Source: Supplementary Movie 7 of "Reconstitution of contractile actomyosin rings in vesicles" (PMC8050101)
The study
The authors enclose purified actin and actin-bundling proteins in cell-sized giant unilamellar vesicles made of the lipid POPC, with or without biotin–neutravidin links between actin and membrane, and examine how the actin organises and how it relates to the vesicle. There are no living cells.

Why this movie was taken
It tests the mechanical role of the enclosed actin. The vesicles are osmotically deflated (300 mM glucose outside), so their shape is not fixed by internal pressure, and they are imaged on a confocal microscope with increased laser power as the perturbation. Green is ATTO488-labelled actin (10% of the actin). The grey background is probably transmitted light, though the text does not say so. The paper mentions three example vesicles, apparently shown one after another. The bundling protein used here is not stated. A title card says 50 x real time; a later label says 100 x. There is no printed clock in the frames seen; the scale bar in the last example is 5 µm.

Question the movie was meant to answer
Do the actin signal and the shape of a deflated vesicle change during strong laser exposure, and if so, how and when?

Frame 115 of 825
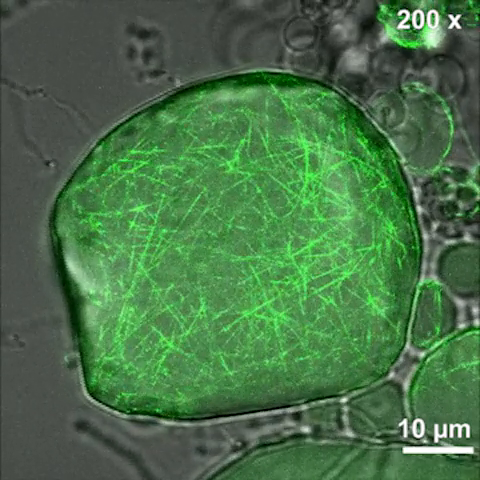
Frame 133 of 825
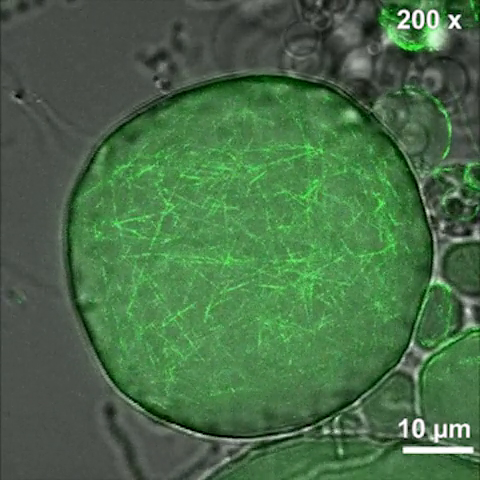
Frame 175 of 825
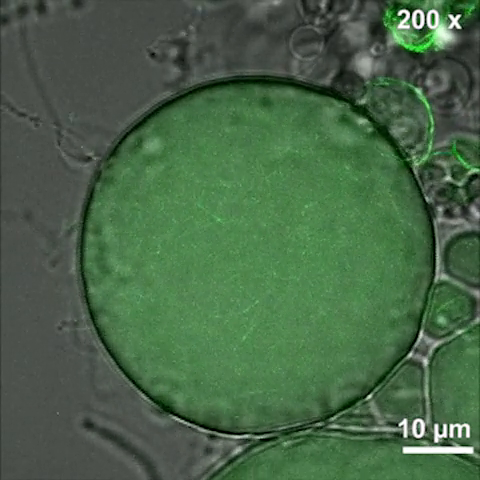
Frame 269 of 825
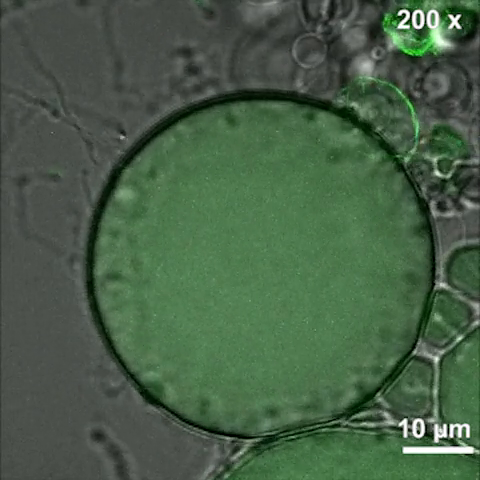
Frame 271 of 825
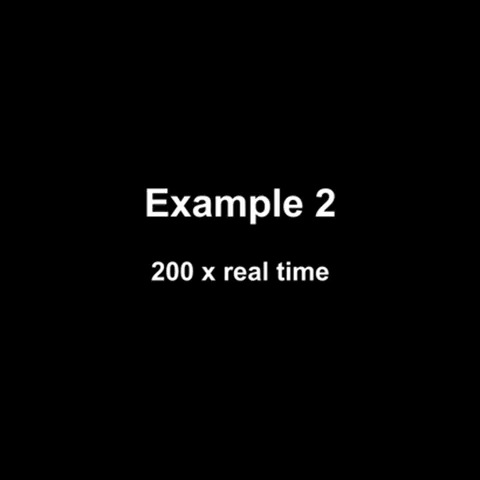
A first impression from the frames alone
Many small dark spots line the rim of the first vesicle once it rounds. Seen: as the first vesicle becomes circular, small dark spots and a few bright ones appear in transmitted light along the inside of its rim. They are plain by 189 and remain to the end; they are not evident in the angular vesicle at 77. The notes do not explain them. Inference: this vesicle shows no long tubes, so its spare membrane may be stored as many small buds, beads or short inward tubes, a different outlet from that of the third vesicle. Alternatives are lipid debris on the outer surface coming into focus as the vesicle grows taller, or protein aggregates.

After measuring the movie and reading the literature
Dark rim spots: real, cause not settled
In one floppy lipid vesicle that rounds up as laser damage removes its actin skeleton, small dark spots come into view inside the outline; they may be old tube roots, beads or debris coming into view, or newly formed membrane buds, and the movie cannot decide.

What cannot be settled comes first. To say what the spots are one needs a membrane dye, z-sections and an undamaged deflated vesicle, and none exists for this movie.

Seen: the first vesicle starts as an angular, actin-lined bag. As strong light removes the actin it rounds, and small dark spots with a few bright ones are then visible inside its outline. They are real: some form persistent tracks, and in 14 late images the detector finds 15.2 per image near the rim and none in the centre. They are also printed, without comment, in Fig. 6b. This is one vesicle.

Two parts of the first reading fail or need narrowing. The vesicle does have tubes: thin ones reach its upper-left rim from frame 77 and more are seen later, so the contrast with the third vesicle does not hold. And the spots do not simply arrive with rounding. The outline is nearly circular by 113-137. In the only sector clear enough to count, spots are present in 2 of 7 images just before rounding, 10 of 14 in the following two periods, and 23 of 24 from frame 181. Recovery of injected spots stayed flat at 41-51%. Earlier images are spoiled by filaments and the dark wall.

Why they appear is inference. I favour, at about one in two, material already on or beside the membrane coming into view as the cortex clears and the vesicle changes height. The late rise runs alongside a wider rim shadow and a smaller area, which the authors read in contracting vesicles as a taller vesicle (Supp. Fig. 14c), and example 3 shows rim beads by eye before it rounds. Against it, both trends merely rise with time: once the trend is removed the link is gone from frame 137 (+0.15 and +0.16, not significant), and the shadow was as wide before rounding, when few spots were seen. Height was never measured.

New membrane buds therefore remain possible, as does debris outside the vesicle; the bright spot slides about 17 um along the rim while dark ones hardly move. Late dark spots show no actin excess, which speaks weakly against actin clumps.

Light-driven loss of actin and return to a sphere is known (PMC7680900), as is storage of spare membrane in tubes (PMC6465328, PMC8564416). What is left as new is only the description of the spots and their late timing in one vesicle; about two thirds of the peer-review file is unread.

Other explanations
1) New buds or short tubes that store spare membrane after cortex loss (first reader), about 0.25. For: few spots in the clear sector just before rounding (2 of 7 images), nearly always later (23 of 24 images from 181); persistent tracks, some mobile, no actin excess; area storage in tubes is known for deflated vesicles. Against: 'no tubes' premise is false; most spots come well after rounding; no membrane dye.
2) Debris outside the vesicle, for example between vesicle and glass, about 0.15. For: debris is abundant nearby and the bright spot drifts about 17 um along the rim while dark spots hardly move. Against: spots stay in the inner-rim zone as the rim moves.
3) Protein aggregates made by photodamage, about 0.05. Against: no green excess; out-of-plane or unlabelled protein is not tested.
4) Compression or sharpening artefact, under 0.02. Against: persistent tracks, empty centre, and the spots are in the printed figure.

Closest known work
NEAREST: PMC7680900 (opened, passages). Same: 488 nm light disassembles bundles in vesicles and they return to spheres; actin-free protrusions become destabilised. Different: rim spots not mentioned in the passages read.
PMC8050101 (opened; source): the spots are printed in Fig. 6b, not discussed.
PMC6465328 (opened, passages): excess area after deflation is stored in many inward nanotubes; driven by polymer-induced spontaneous curvature, no actin.
PMC8564416 (opened, passages): luminal nanotubes as area reservoirs; plasma-membrane vesicles, no actin loss.
PMC12550850 (opened, passages): deflated adhered vesicles; those with tubules, pearls or other defects were excluded, with dust and membrane aggregates attaching to vesicles under PEG depletion.
PMC6081385 (abstract only): inward nanotubes on osmotic deflation.
LEFT AS NEW: only the description and timing of the rim spots in one vesicle.

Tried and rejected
Whole-rim counting before about frame 130 (swamped by filaments and dark wall). Removing actin from transmitted light by regression (coefficient about 0.01). Linking the drifting bright spot to an outside tube base: the tube stays near 220 deg while the spot passes by. Image-by-image link of spot number to rim shadow or area: gone after detrending from 137; over all 52 images a detrended link to same-sector shadow remains (+0.52), but it includes the contaminated first images and falls to +0.26 (p 0.09) from 101. Automatic count in example 3: marks the dark rim itself, unusable. Elapsed time not computed, since the title card says 50x and the label 200x.

